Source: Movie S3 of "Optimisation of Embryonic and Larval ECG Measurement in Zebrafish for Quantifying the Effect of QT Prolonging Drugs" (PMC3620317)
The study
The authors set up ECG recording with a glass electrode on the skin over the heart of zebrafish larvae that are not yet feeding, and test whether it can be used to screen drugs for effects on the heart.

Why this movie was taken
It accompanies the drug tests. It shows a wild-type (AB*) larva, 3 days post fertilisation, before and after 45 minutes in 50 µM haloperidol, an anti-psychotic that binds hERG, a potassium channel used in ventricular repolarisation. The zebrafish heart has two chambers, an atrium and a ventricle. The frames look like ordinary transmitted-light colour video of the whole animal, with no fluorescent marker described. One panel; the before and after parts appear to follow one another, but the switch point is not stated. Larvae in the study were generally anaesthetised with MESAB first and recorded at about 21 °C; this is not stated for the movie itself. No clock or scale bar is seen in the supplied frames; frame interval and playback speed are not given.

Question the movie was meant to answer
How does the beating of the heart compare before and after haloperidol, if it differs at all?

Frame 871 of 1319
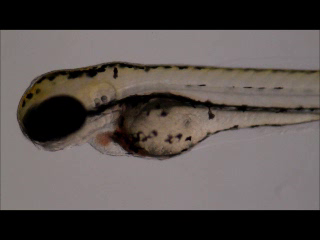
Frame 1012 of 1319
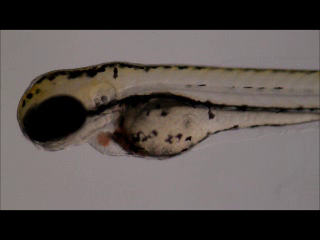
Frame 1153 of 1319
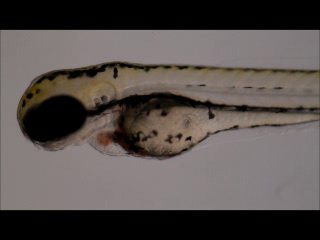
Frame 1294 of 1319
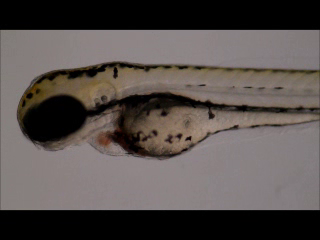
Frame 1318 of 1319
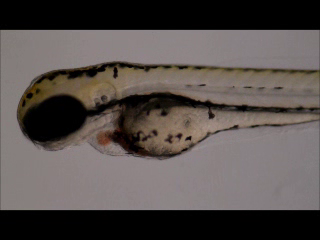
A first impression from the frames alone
The ventricle relaxes and refills quickly, yet does not beat again for at least 27 frames. Each treated contraction takes about 3 frames and refilling about 6, so the muscle is mechanically relaxed well before the 15 frames of one baseline cycle. If an action potential long enough to block the next impulse were the whole cause, a lengthened contraction or slow relaxation would often be expected, because calcium entry and contraction tend to outlast a normal beat. The frames instead show brisk beats and a full, still chamber. This could mean block in the atrioventricular canal, refractoriness that outlasts repolarisation (for example through the sodium-channel effects raised earlier), absent atrial impulses, or a long plateau at which calcium has already been cleared. Visible relaxation does not prove electrical recovery.

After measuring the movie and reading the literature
Drugged fish heart relaxes fast, then pauses long
In one haloperidol-treated zebrafish larva, all nine ventricular beats were brief and followed by fast refilling, but the next beat came only after one or two seconds, in repeating pairs, and after the first beat of each pair the chamber did not stay full but partly paled again.

What cannot be decided comes first. The movie has no voltage, no calcium and no usable atrial signal, so it cannot show why beats are missing. And the phrase 'full, still chamber' fits only 4 of 9 treated beats.

Before haloperidol the heart beats every 15.4 frames. Afterwards there are nine beats, in pairs: gaps of 27-30 frames alternate with 60-63. All eight gaps are at least 27 frames, as the first reader said. Each beat is brisk, and colour returns in about six frames. Measured the same way before and after, contraction is shorter under drug in all three arrhythmia movies: 7.5 to 4.7 frames with haloperidol (coarsely sampled), 7.6 to 2.4 with pimozide, 9.2 to 4.4 with terfenadine. Quick relaxation followed by a long wait is therefore real in three of three treated larvae, though fish position differs between clips.

In the long gaps the ventricle is full and still. In the short gaps it refills, then its core pales again until the second beat: five of five first beats, no second beats out of four, with no matching change in yolk, muscle or head. Little blood leaves the heart; the base darkens, so blood is mainly redistributed. This did not repeat in either other drug movie. I take it as probably a filling effect; a weak late contraction is possible but unlikely.

Does quick relaxation speak against a long action potential? Only weakly. The paper's mean QTc at this dose rises from 0.499 to 0.586 s, about 15 to 18 frames if playback is real time, while even the baseline contraction lasts about half that. Mechanical recovery before electrical recovery looks normal in these larvae (inference). Yet a shortened contraction is not what a long plateau would simply predict, and such a QT does not explain 60-frame pauses. AV-canal block, slowed conduction and missing atrial impulses remain open. No atrial beat was seen in the pauses, but none was seen before conducted beats in S4 either, so that absence is uninformative.

The source paper reports '2:1 AV block' with these movies and plots QTc; Figs S5-S7 and Tables S9-S11 add nothing on mechanics. The nearest known result, PMC8533351, says the terfenadine-treated ventricle 'remained contracted' during the missed beat; here it relaxes first. That contrast is the part left as new. With one haloperidol larva and a known class of arrhythmia, I score it modestly.

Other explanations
1. AV-canal block with unchanged atrial rate (6:2 mixture in S3). For: intervals near multiples of 15. Against: no reproducible motion in long gaps of S2, S3, S4 (split-half covariance about 0-0.1 vs systolic 12-39). But S4 shows no atrial motion before conducted beats either: the positive control fails, so absence proves nothing. About 20%.
2. Missing or slowed atrial/pacemaker impulses, or 3:2 grouping of a slower atrium (30 frames in S3; 18.4 in S4). For: silent pauses; S4's 20/35 fits 3:2. Against: no independent atrial trace. About 20%.
3. Other (including sodium-channel loss of excitability as seen with quinidine, PMC4161048). About 5%. Rivals 1-3 are for the main cause.
For the re-paling only: (a) passive filling, red-cell redistribution or valve leak, about 55% (for: small net OD fall, absent in S2/S4); (b) late partial contraction or secondary plateau, about 12-15% (for: only before short-coupled beats; against: little ejection, 0 of 2 other movies); (c) atrial event, about 15% (against: sustained about 15 frames, base darkens rather than brightens as before beats, no recurrence at +45, +60, +75); (d) compression, under 5% (a check controls); remainder unknown.
Different larva or mounting: pigment pattern differs before and after in S3, so the 7.5 vs 4.7 comparison may not be within one view or fish.

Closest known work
Nearest, opened in passages: PMC8533351. 3 dpf larvae, terfenadine 10 uM for 24 h, A:V ratio 0.51 (2:1 block); 'During the missing ventricular excitation, the ventricle remained contracted', read as refractory plateau. Same: hERG blocker, missed ventricular beats. Differs: here 9 of 9 beats relax within about 6-9 frames, and contraction is shorter than baseline. Left as new: brief-contraction timing with paired beats under haloperidol, and the re-paling in one fish.
PMC3620317 (source, opened): AV block and QTc; no mechanics.
PMC3925185 (opened passages): breakdance zerg mutants, prolonged ventricular repolarisation with 2:1 rhythm.
PMC4161048 (opened passages): quinidine gives 1:3 AV block or loss of ventricular action potentials in larvae, so sodium-channel action is a real alternative.
PMC6243390 (abstract only): terfenadine AV block in larvae. PMC7565502 (abstract only): longer ventricular contraction in human long QT, the expectation not met here.

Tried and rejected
Atrial motion in pauses: edge ROIs, spectral maps, split-half covariance, SVD all at control level, but the positive control (atrium before beats in S4) also failed. Re-paling as a general drug effect: rejected, 0 of 2 other movies. Re-paling as looping or global compression: not supported. Redness area: uninformative. Main movie at full rate: not available. Automatic peak finding in S4 missed one beat near 1145; checks have all 16. Ten literature searches found no paper describing relaxation timing plus paired beats under haloperidol; the search covers titles and abstracts only.

